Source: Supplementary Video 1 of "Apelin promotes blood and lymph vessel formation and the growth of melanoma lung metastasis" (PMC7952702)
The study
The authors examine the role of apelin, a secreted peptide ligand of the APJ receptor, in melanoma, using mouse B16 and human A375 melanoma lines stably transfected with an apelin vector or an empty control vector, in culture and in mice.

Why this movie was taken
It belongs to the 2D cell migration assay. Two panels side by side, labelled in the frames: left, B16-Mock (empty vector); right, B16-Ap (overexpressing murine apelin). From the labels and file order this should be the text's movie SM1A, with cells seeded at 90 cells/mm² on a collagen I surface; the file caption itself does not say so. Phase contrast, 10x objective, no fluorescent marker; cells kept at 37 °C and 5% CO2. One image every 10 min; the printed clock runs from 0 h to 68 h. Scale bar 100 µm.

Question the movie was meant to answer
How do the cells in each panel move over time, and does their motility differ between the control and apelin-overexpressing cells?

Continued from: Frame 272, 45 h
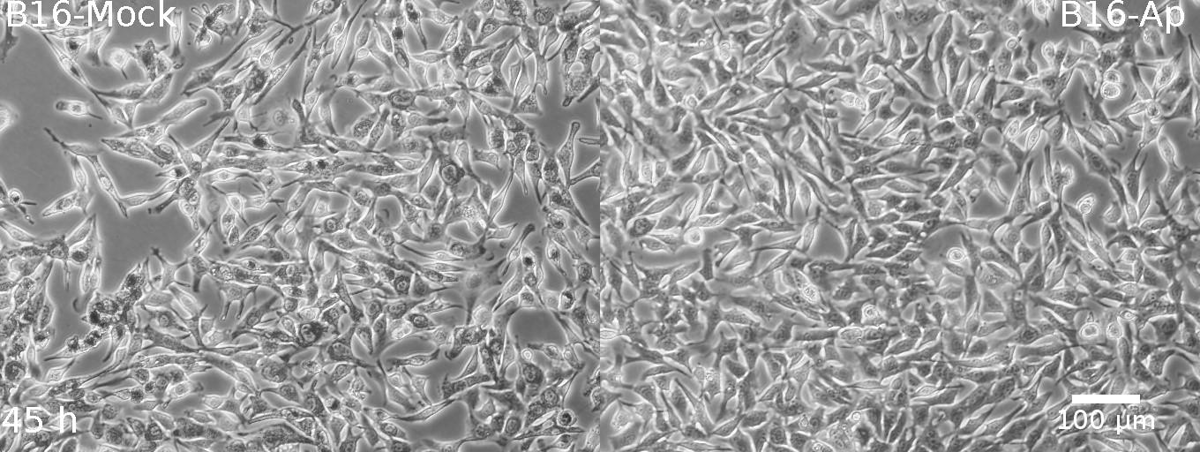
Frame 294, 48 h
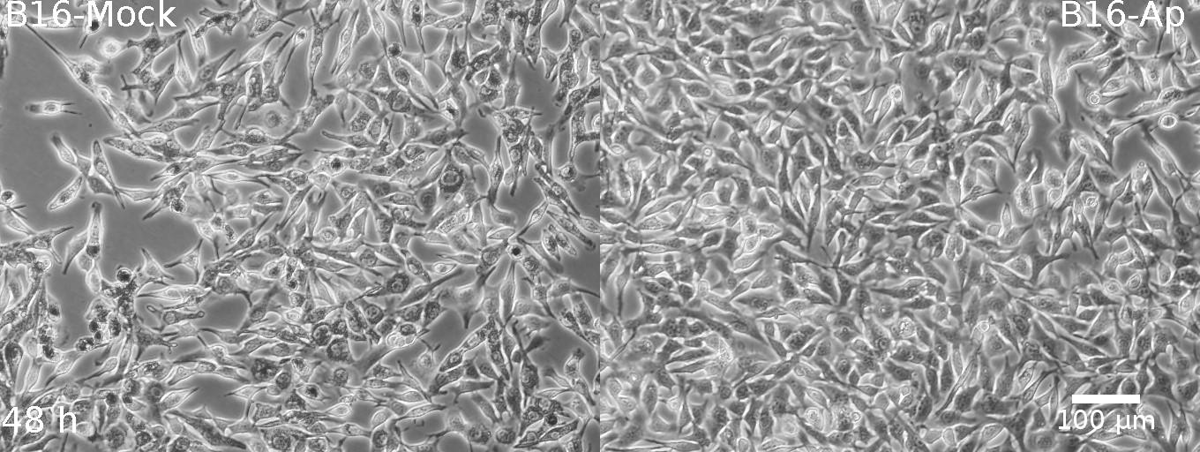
The B16-Ap cells move open space around at the right more than they remove it. A chain of diagonal spindles holds the left bank until about 46–47 h, then parts from it and its cells shift to the right. The space above the break widens while the gap below fills, so traction probably overcame a narrow cell-cell contact. Division feeds the filling: a bright doublet beside the lower gap flattens within roughly an hour into two pointed, spreading daughters. The granular body nearby persists without spreading as neighbours crowd around it, again favouring degeneration or failed cytokinesis. The triangular space near the centre, new at 44 h, has closed.

In the control, the bright cell freed at about 43 h becomes a slender spindle and crawls about 35 µm farther into bare collagen, so a solitary cell can sustain directed travel at some 10 µm/h. Spindles behind it leave the left-gap boundary open again, while others extend down through the lower-right hole. Such a runner is the exception there: typical local movement is about 4 µm/h in the control against about 7 µm/h in B16-Ap, so the denser line is now the more mobile one.

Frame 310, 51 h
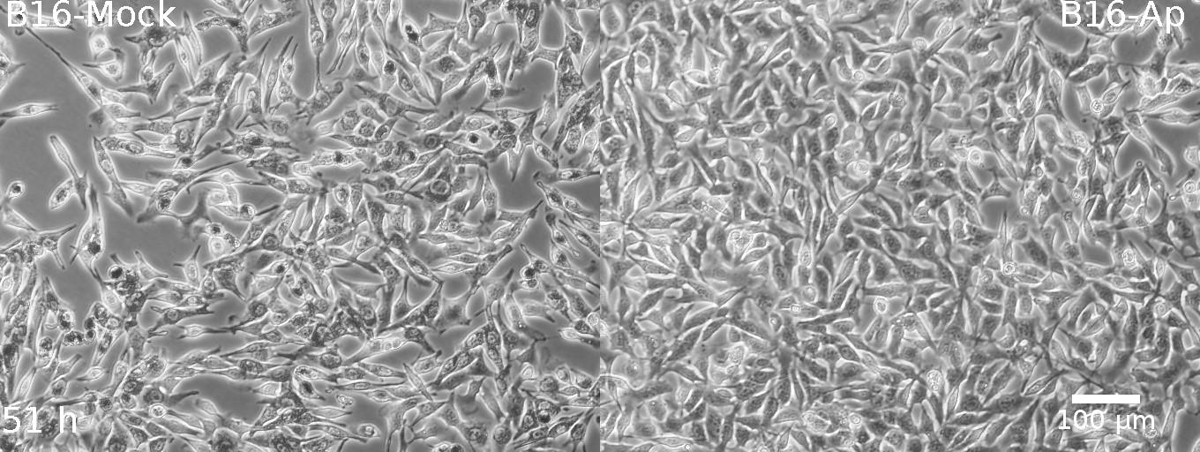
The B16-Ap cells fill their remaining gaps by joint extension from the banks. At the right, a cluster of spindles between the upper and lower spaces reaches down with its tips roughly parallel, and by about 50 h these meet the cells below, so the lower space is cut back to a small pocket. Neighbours close the space above, where a broad, thin cell spreads. Actin-driven protrusion along neighbouring cells probably drives this. A pointed spindle at the bank keeps its tip in open collagen all 3 h while the gap narrows around it, so some edge cells hold still. A bright doublet at its base flattens within roughly an hour, so division again contributes.

The control cells still relocate space. The free spindle crawls about 30–35 µm farther the same way, reaching the field edge, so its polarity has persisted for hours. The lower-right hole largely fills, while open space remains at centre right. B16-Ap is now much the denser field, yet crowding has not stilled it: its cells shift at about 7 µm/h, against about 4 µm/h in the control. The difference is not explained by free space, though whether APJ signalling or a clonal trait sustains it cannot be read here.

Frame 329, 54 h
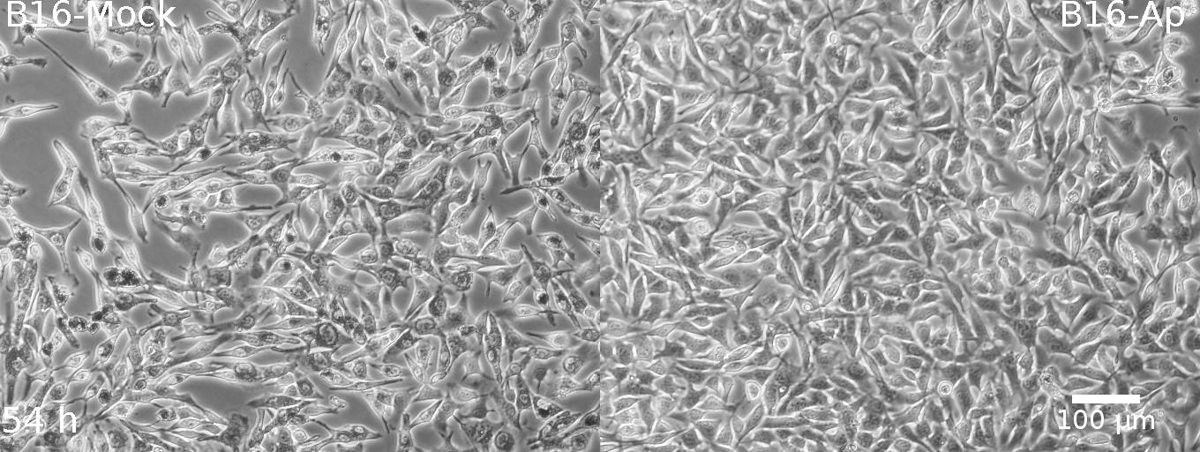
The B16-Ap cells go on filling most of their spaces, but they also break a link at the right. There a spindle and a thin process separate two open spaces. By about 53 h that boundary parts and the spindle shortens into a bright, compact body, probably because contraction exceeded adhesion, or because mobile neighbours pulled away. Cells below crowd upward, so the space shifts toward the upper right edge. Farther left, neighbours close the small gap and the pocket. One doublet flattens within about 40 min, but a granular cell beside the left gap stays round for about 2 h, its fate unresolved.

In the control, a dark spindle crosses the centre-right gap by about 53 h, and cells from the central mass narrow the left space. The solitary spindle at the field edge, apparently the one that crawled there, has stalled despite open collagen ahead. Its directed travel was therefore a bout, which shows why long tracks are needed to compare the lines.

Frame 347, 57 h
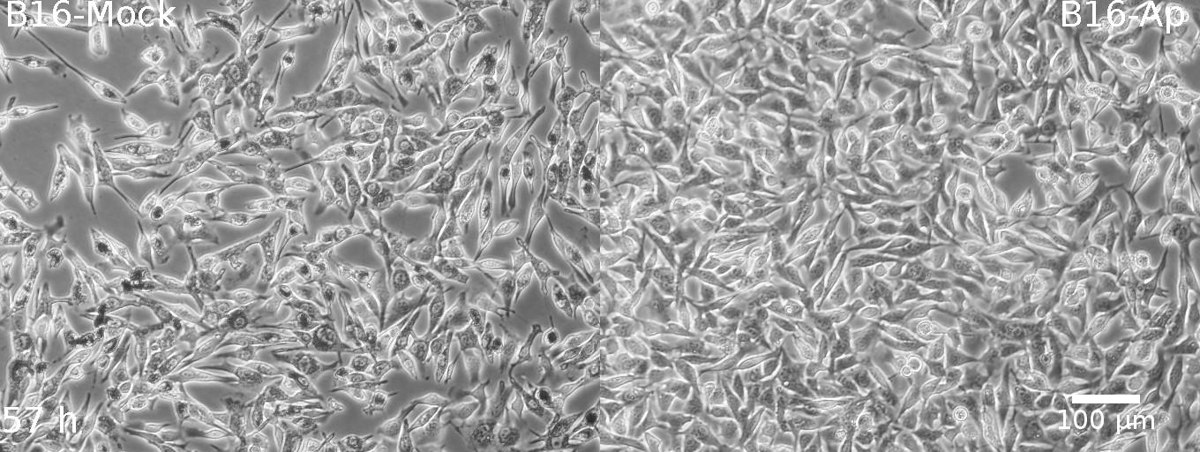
The B16-Ap cells swap one open space for another, so this dense layer is still being remodelled by active movement, at about 7–8 µm/h against about 4 µm/h in the control. Beneath a long, thin process at the upper right, cells push into the space from about 55 h. The process is lost between about 56 and 57 h, and the space becomes small pockets. Meanwhile the gap to its left widens until about 56 h and stays open, as cells there crawl apart or contraction exceeds adhesion. Between them, diagonal spindles give way to a broad, dark cell body with an arching extension. The granular cell beside the left gap, unresolved at 54 h, appears to become pointed and spread by 57 h, favouring delayed spreading over death. Several round cells and touching pairs suggest continuing division.

In the control, cells fill part of the lower-centre gap while spaces open within the central mass. A cell at the upper left stays round for nearly 2 h yet shifts toward its neighbours, so it is probably weakly attached. The spindle at the field edge remains stalled.

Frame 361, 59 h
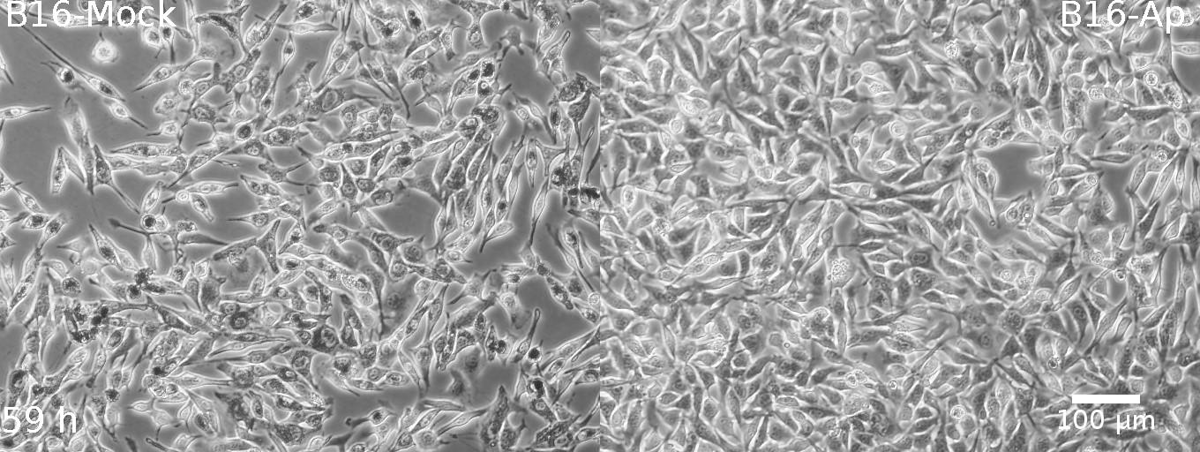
The B16-Ap cells open one space while partly filling another, so dense packing has not frozen this layer. At the right, the dark cell with the arching extension draws in its process during the 58th hour. The cells on either side then part, and a tall, narrow space stands open there by 59 h, probably because tension outlasted the adhesions. Cells below crowd into the lower-right pocket and largely close it. The gap to the left keeps roughly its size: a forked protrusion reaches in from its left bank but withdraws by about 58 h, so protruding is not the same as advancing. Beside that bank, a round cell becomes a doublet and flattens within about an hour, so division continues.

In the control, cells separate along the upper and centre-right margins, opening longer channels between spindles. At the upper left, an elongated cell in bare collagen rounds up by 59 h, possibly entering mitosis. Its previously round neighbour stays round through most of the interval, too long for ordinary mitosis. The field-edge spindle remains stalled.

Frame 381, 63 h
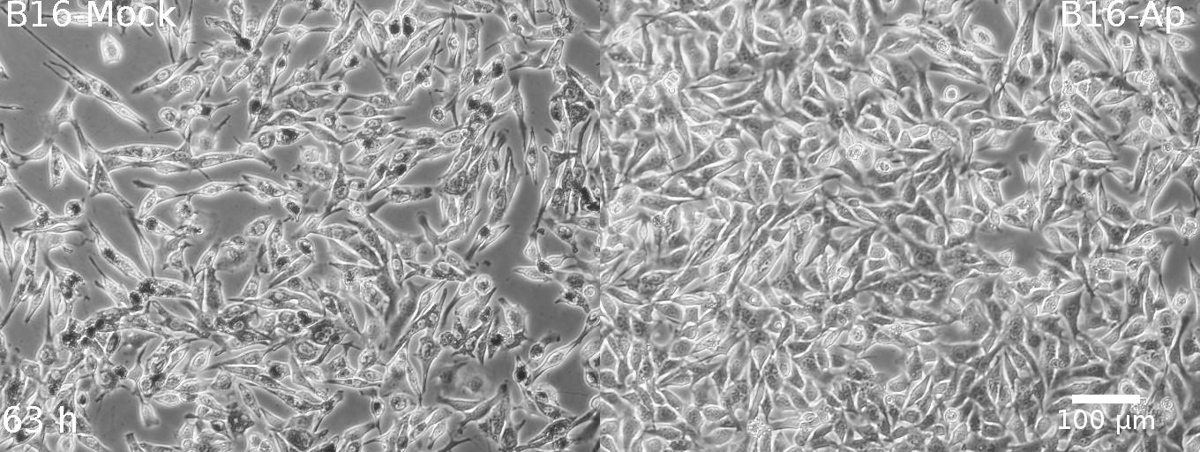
The B16-Ap cells close most of their left-hand gap at the right of the field, again trading one space for another. The gap holds its size until about 62 h. Then a blunt-tipped cell from its right bank and a dark process from its left reach in, leaving a smaller, irregular space by 63 h. Below, cells separate along a narrow seam from about 60–61 h and a wide slit remains, probably because traction exceeds local adhesion. The tall space to the right widens until about 61–62 h, when a pointed spindle stands free in it, then shrinks as neighbours move in.

In the control, cells between the centre-right channel and the lower-right hole part by about 62 h, joining the two, while spindles and a broad, thin cell occupy much of the lower-centre gap. A round cell in bare collagen at the upper left stays round until about 61 h, then becomes pear-shaped without forming a doublet, so weak attachment or slow respreading now seems likelier than the mitosis I suggested.

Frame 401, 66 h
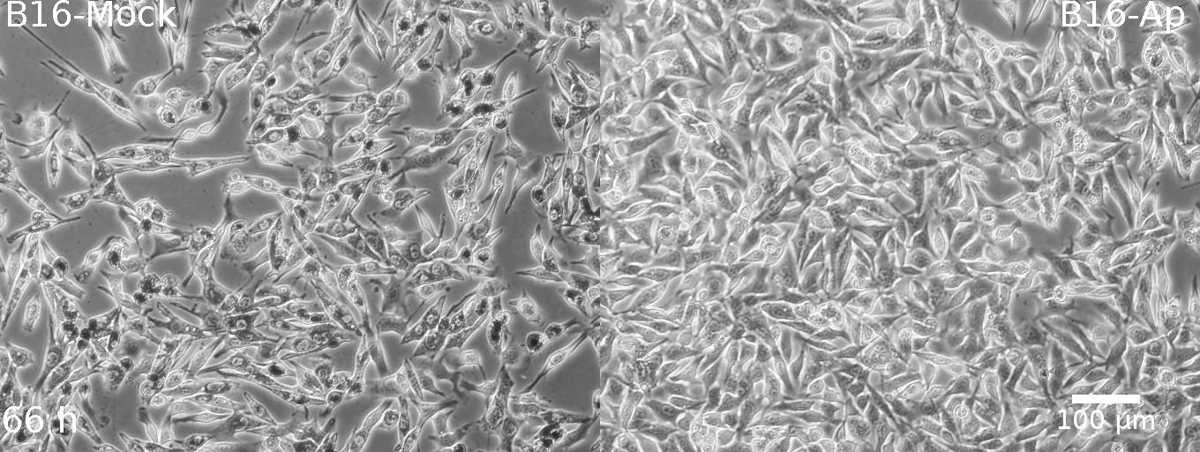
The control cells keep their network open while B16-Ap cells keep trading small spaces in a dense, still mobile layer. In the control, neighbours draw apart around the upper-left strands, so broad gaps flank a chain of spindles that itself holds, probably where contraction exceeds weak contacts. The pear-shaped cell at the upper left stays plump to about 64 h, then elongates into a slender form by 66 h, supporting slow respreading over mitosis. A round doublet nearby at 64 h suggests division. Very dark cells now dot the control but are absent from B16-Ap. Many are still attached and spread, with coarse dark granules packed around a pale nucleus, so melanin loading fits them better than death; some compact, round ones could be dying.

In B16-Ap, where cells shift at about 7 µm/h against 4 µm/h in the control, the wide slit at the right shrinks to about half its area, while the space above it persists in reduced form and a small new one opens to its upper left by 66 h. Two round, granular cells become a lobed cluster by about 64 h that does not flatten by 66 h. Crowding may deny them collagen, or they may be degenerating.

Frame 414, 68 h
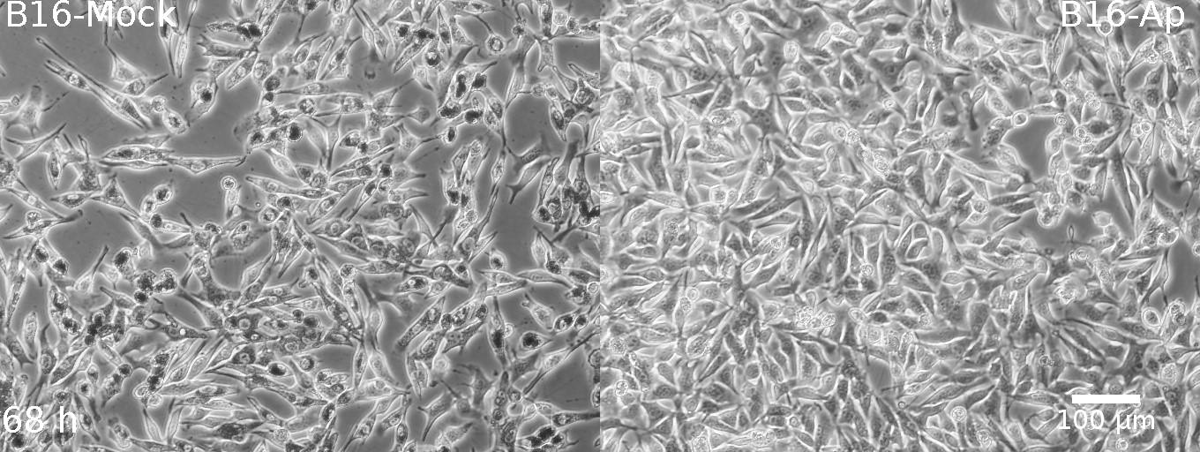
The B16-Ap cells open one more space at the right while closing its neighbour, so even this dense layer stays mobile to the end. Cells part beside a round cell at about 66 h, and the opening widens steadily to 68 h, while the horizontal space to its left fills by about 67 h. Actomyosin pull probably exceeds adhesion on one side as protrusion fills the other. In the slit below, a knob-tipped process separates from the bank and is left as a tiny, stationary sliver, probably a torn-off tail or a very thin cell. Nearby, a bright round cell becomes a doublet and starts flattening within roughly 40 min, so division continues. The granular cluster still does not spread, which favours degeneration.

In the control, cells bridge the centre-right channel by about 67 h, yet broad gaps remain, and the very dark cells persist.

Over 68 h the two lines have exchanged places. Control cells moved about twice as fast while sparse, then slowed as their contacts grew, and now shift at about 4 µm/h with some 12% of the surface open. B16-Ap cells kept their pace and quickened, now shifting at about 7 µm/h in a layer with only 1–2% open. These are local movements in one field per line, so they rank the fields but cannot show that apelin is the cause.

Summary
B16 melanoma cells crawl on collagen by extending actin-driven protrusions, anchoring them, probably through integrins, and pulling up the rear. Both lines were attached at 0 h and lengthened into spindles by 8 h while dividing. While sparse, control cells moved about twice as fast (typical local movement about 12 µm/h against 5–6 µm/h over the first 8 h), linking islands into a network by 14 h; many B16-Ap cells lengthened with little net travel. The speeds met at about 6 µm/h between 14 and 17 h. Control cells then slowed to about 4 µm/h and broke bridges at about 30 and 39–40 h, probably because contraction exceeded adhesion. B16-Ap cells quickened to about 7 µm/h by 45 h, although only 1% of their surface was still open. They went on trading small spaces to 68 h. Control coverage stalled from about 24 h, with 8–13% of the surface left open, and very dark cells accumulated there late. A solitary control spindle crawled into bare collagen from about 43 to 51 h, then stalled.

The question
The movie answers this for one field per line. Cells of both lines stretch, slide along neighbours, cross gaps and retract, and their motility does differ, but the sign changes with time. Control cells move more in the sparse early hours; from about 20 h onward B16-Ap cells move more, and from about 40 h the difference is nearly twofold. Free space does not explain the late gap: where both lines are tightly packed, local movement is about 4 µm/h in the control and 7 µm/h in B16-Ap. The apelin line therefore keeps its motility as density rises, while the control loses it. These values follow small patches of cell texture over 20–30 min, so shape change contributes and long-range travel is less certain: net shifts over 1.5 h differ less, about 6 against 7–8 µm late on. In the study's A375 movie, apelin-overexpressing cells also move more than their control, and do so throughout. One clone and one field cannot assign the cause to apelin; tracks at matched density across replicates are needed.

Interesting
First, the speeds cross over. Either apelin relieves contact-dependent slowing, or the clones differ. B16/BL6 cells do express APJ (PMC9912982), so autocrine signalling is plausible, yet deleting APJ there increased transwell migration, so the link is not simple. I am confident of the crossover in these fields, not of its cause; an APJ antagonist and matched seeding densities would test it.

Second, very dark cells are few in the control through about 51 h, rise after about 54 h, and remain absent from B16-Ap. Many are spread cells with coarse dark granules around a pale nucleus, so melanin is likelier than death, and apelin may restrain pigmentation. Slow and pigmented may be one differentiated state; that is a guess. Melanin assays, tyrosinase staining and a live death dye would separate these.

Third, B16-Ap covers the surface while the control stalls. Apelin increased B16 proliferation in other work (PMC9912982), which could explain the filling, together with survival and movement; counts of nuclei, divisions and deaths would tell. Gap-edge cells in both lines often point into bare collagen without advancing, so open space alone does not set speed; traction force microscopy, low-dose blebbistatin and N-cadherin blocking would show whether tension or contacts hold them.

